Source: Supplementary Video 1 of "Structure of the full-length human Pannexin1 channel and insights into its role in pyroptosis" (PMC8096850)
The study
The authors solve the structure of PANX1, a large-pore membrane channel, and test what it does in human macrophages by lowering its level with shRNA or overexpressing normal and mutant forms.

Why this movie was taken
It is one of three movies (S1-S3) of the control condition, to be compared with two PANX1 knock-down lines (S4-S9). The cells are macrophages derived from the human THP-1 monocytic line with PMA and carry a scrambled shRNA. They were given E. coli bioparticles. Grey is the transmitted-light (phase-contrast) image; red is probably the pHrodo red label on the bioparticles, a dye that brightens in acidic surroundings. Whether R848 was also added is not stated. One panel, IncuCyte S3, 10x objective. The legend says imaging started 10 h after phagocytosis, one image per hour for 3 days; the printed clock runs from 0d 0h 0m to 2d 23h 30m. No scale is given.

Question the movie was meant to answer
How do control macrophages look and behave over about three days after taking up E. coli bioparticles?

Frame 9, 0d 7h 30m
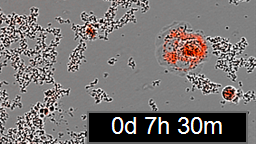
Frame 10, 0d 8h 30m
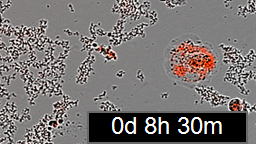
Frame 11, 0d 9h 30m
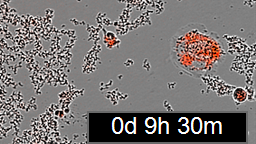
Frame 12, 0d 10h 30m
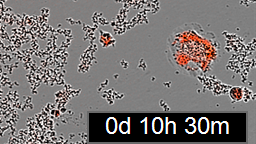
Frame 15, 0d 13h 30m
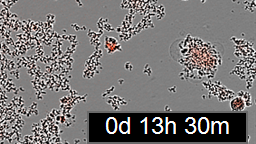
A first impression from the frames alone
Phagosome signal collapses before the giant macrophage balloons. Seen: at 0d 10h 30m the giant is strongly labelled with a lamella. At 0d 11h 30m much of the label is gone and the lamella has faded while the granules stay. By 0d 13h 30m the label is mostly lost and thin clear balloons flank a granular body. Known: pHrodo-type dyes dim when pH rises, and lysosome leakage can precede lytic death in other cells. Inference: loss of compartment acidity may be an upstream step rather than a result of membrane rupture. If so, it is a visible early marker of death to compare with the PANX1 knock-downs. Hourly sampling and a single cell limit the claim, because a small membrane pore formed within that hour could also explain it.

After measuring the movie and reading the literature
Engulfed-bacteria glow fades as macrophages balloon and die
In dying human macrophages the acid-sensitive red glow of swallowed bacteria particles is largely lost around the time the cell edge fails and clear balloons appear, but the order varied among the five ballooning cells checked, and hourly images cannot show that acidity is lost before the cell membrane leaks.

The test that would decide this finding cannot be run here: no DNA-entry dye and no pH-insensitive cargo dye is in the movie. What follows is a test of the visible order only.

A human macrophage that has eaten acid-sensing E. coli particles glows red while they sit in acidic phagosomes. In the giant cell of S1 the glow falls 58% between frames 12 and 13 and 85% by frame 14, while the granular body keeps its area and contrast. Neighbouring debris stays sharp and a nearby cell stays red, so focus and bleaching do not explain it. Blisters appear at frame 14 and clear balloons at frame 15. The observation is confirmed for that cell.

Across five ballooning cells the order is mixed. Most label is gone before the balloon in two (S1 giant; S3 lower cell). The S2 giant loses a quarter beforehand and most in the balloon hour. A knock-down cell in S4 swells first with its label intact, then loses it and turns pale in one hour. A small S2 cell still shows red as a faint bubble appears. One S3 round cell dims with no balloon seen, and the S4 giant dims and recovers while it persists. Dimming is therefore neither unique to ballooning nor a clean sign of death. One shrinking S1 cell keeps its label for about 11 to 14 h.

The causal claim is weaker still. In S1 the big drop falls in the same hour as the fading of the lamella. In mouse macrophages swelling follows dye entry through gasdermin pores (PMC5682879), so a balloon is not the first leak. Lysosome staining there declines 6 to 9 minutes before Sytox Green entry (PMC6294780), an interval hourly frames cannot resolve. Two cells favour the reader: central grains in S1 dim from frame 7 to 12, and the S3 giant dims over about eight hours. Movement or digestion of cargo could do the same.

The paper plots the population fall of pHrodo signal in controls and its persistence in knock-downs (Fig. S10b, d) and sketches red material escaping a broken cell (S10e). It gives no single-cell order in the passages read.

I conclude that the collapse is real and is most likely part of known lytic macrophage death, seen here in human cells with swallowed cargo. That acidity loss lies upstream of membrane leakage is not shown.

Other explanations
1. Phagosome damage upstream of, and causing, plasma-membrane damage (the reader's claim), about 15%. For: bulk loss before the balloon in 2 of 5 cells; central dimming in S1; label loss without a balloon in the S3 round cell. Against: in S1 the big drop coincides with lamella failure; in S2 giant most is lost in the balloon hour; the S4 cell is a swollen refractile dome with label intact at frames 5 to 9 (39,381-41,528) and still red at frame 11, so swelling preceded label loss there (the caption hides part of it, so sums at frames 10-12 are unreliable). 2. Digestion, exocytosis or loss of dye at unchanged pH, about 12%. For: slow decline before frame 12; the phase granules are not proven to be the labelled cargo. Against: 85% loss in two hours with granules unchanged. 3. Focus, bleaching, display, about 3%: neighbours stay sharp and red, and knock-down fields stay bright. Also relevant: one S1 cell that shrinks at frames 8-11 keeps label to about frame 22 with no balloon (n=1).

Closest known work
Nearest, opened: PMC6294780: in mouse macrophages LysoTracker declines 6-9 min before Sytox Green entry in two inflammasome types. Same: acidic-compartment signal lost near lytic death. Differs: mouse, other triggers, lysosome probe, minute sampling, DNA dye. Left as new: only the example in human THP-1 macrophages with pHrodo cargo, at hourly sampling. PMC5682879 (opened): swelling follows gasdermin-pore dye entry. Not opened, abstracts only: PMC5012892 (IncuCyte pHrodo bioparticle assay), PMC2775945 (lysosome permeabilization in anthrax-toxin pyroptosis), PMC3271072 (phagosomal rupture by M. tuberculosis and THP-1 death).

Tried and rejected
Focus loss, bleaching, frame splice and drift as causes of the S1 drop. A balloon-area measure: halo texture rises only slightly with the balloon (0.14 to 0.24, frames 13 to 15), so balloon onset was read by eye and is uncertain by a frame. The S2 mask area jumps between 1,671 and 3,489 px because debris joins it, so 'granules unchanged' is claimed for S1 only. Label as a clean death marker: S4 giant sum falls from 224,867 at frame 1 to 130,665 at frame 17 and returns to 252,832 at frame 51 in a cell that persists (part may be movement in the box), so dimming alone does not mean death. S5 and S7 whole-field label does not collapse (about 178,000-271,000 and 77,000-102,000 through frame 60), but those sums mix cells. Frame-by-frame balloon timing of the S3 giant was not settled. Searches found no direct report of pHrodo loss at macrophage lysis or PANX1 and phagosome acidity, which is not proof of absence.

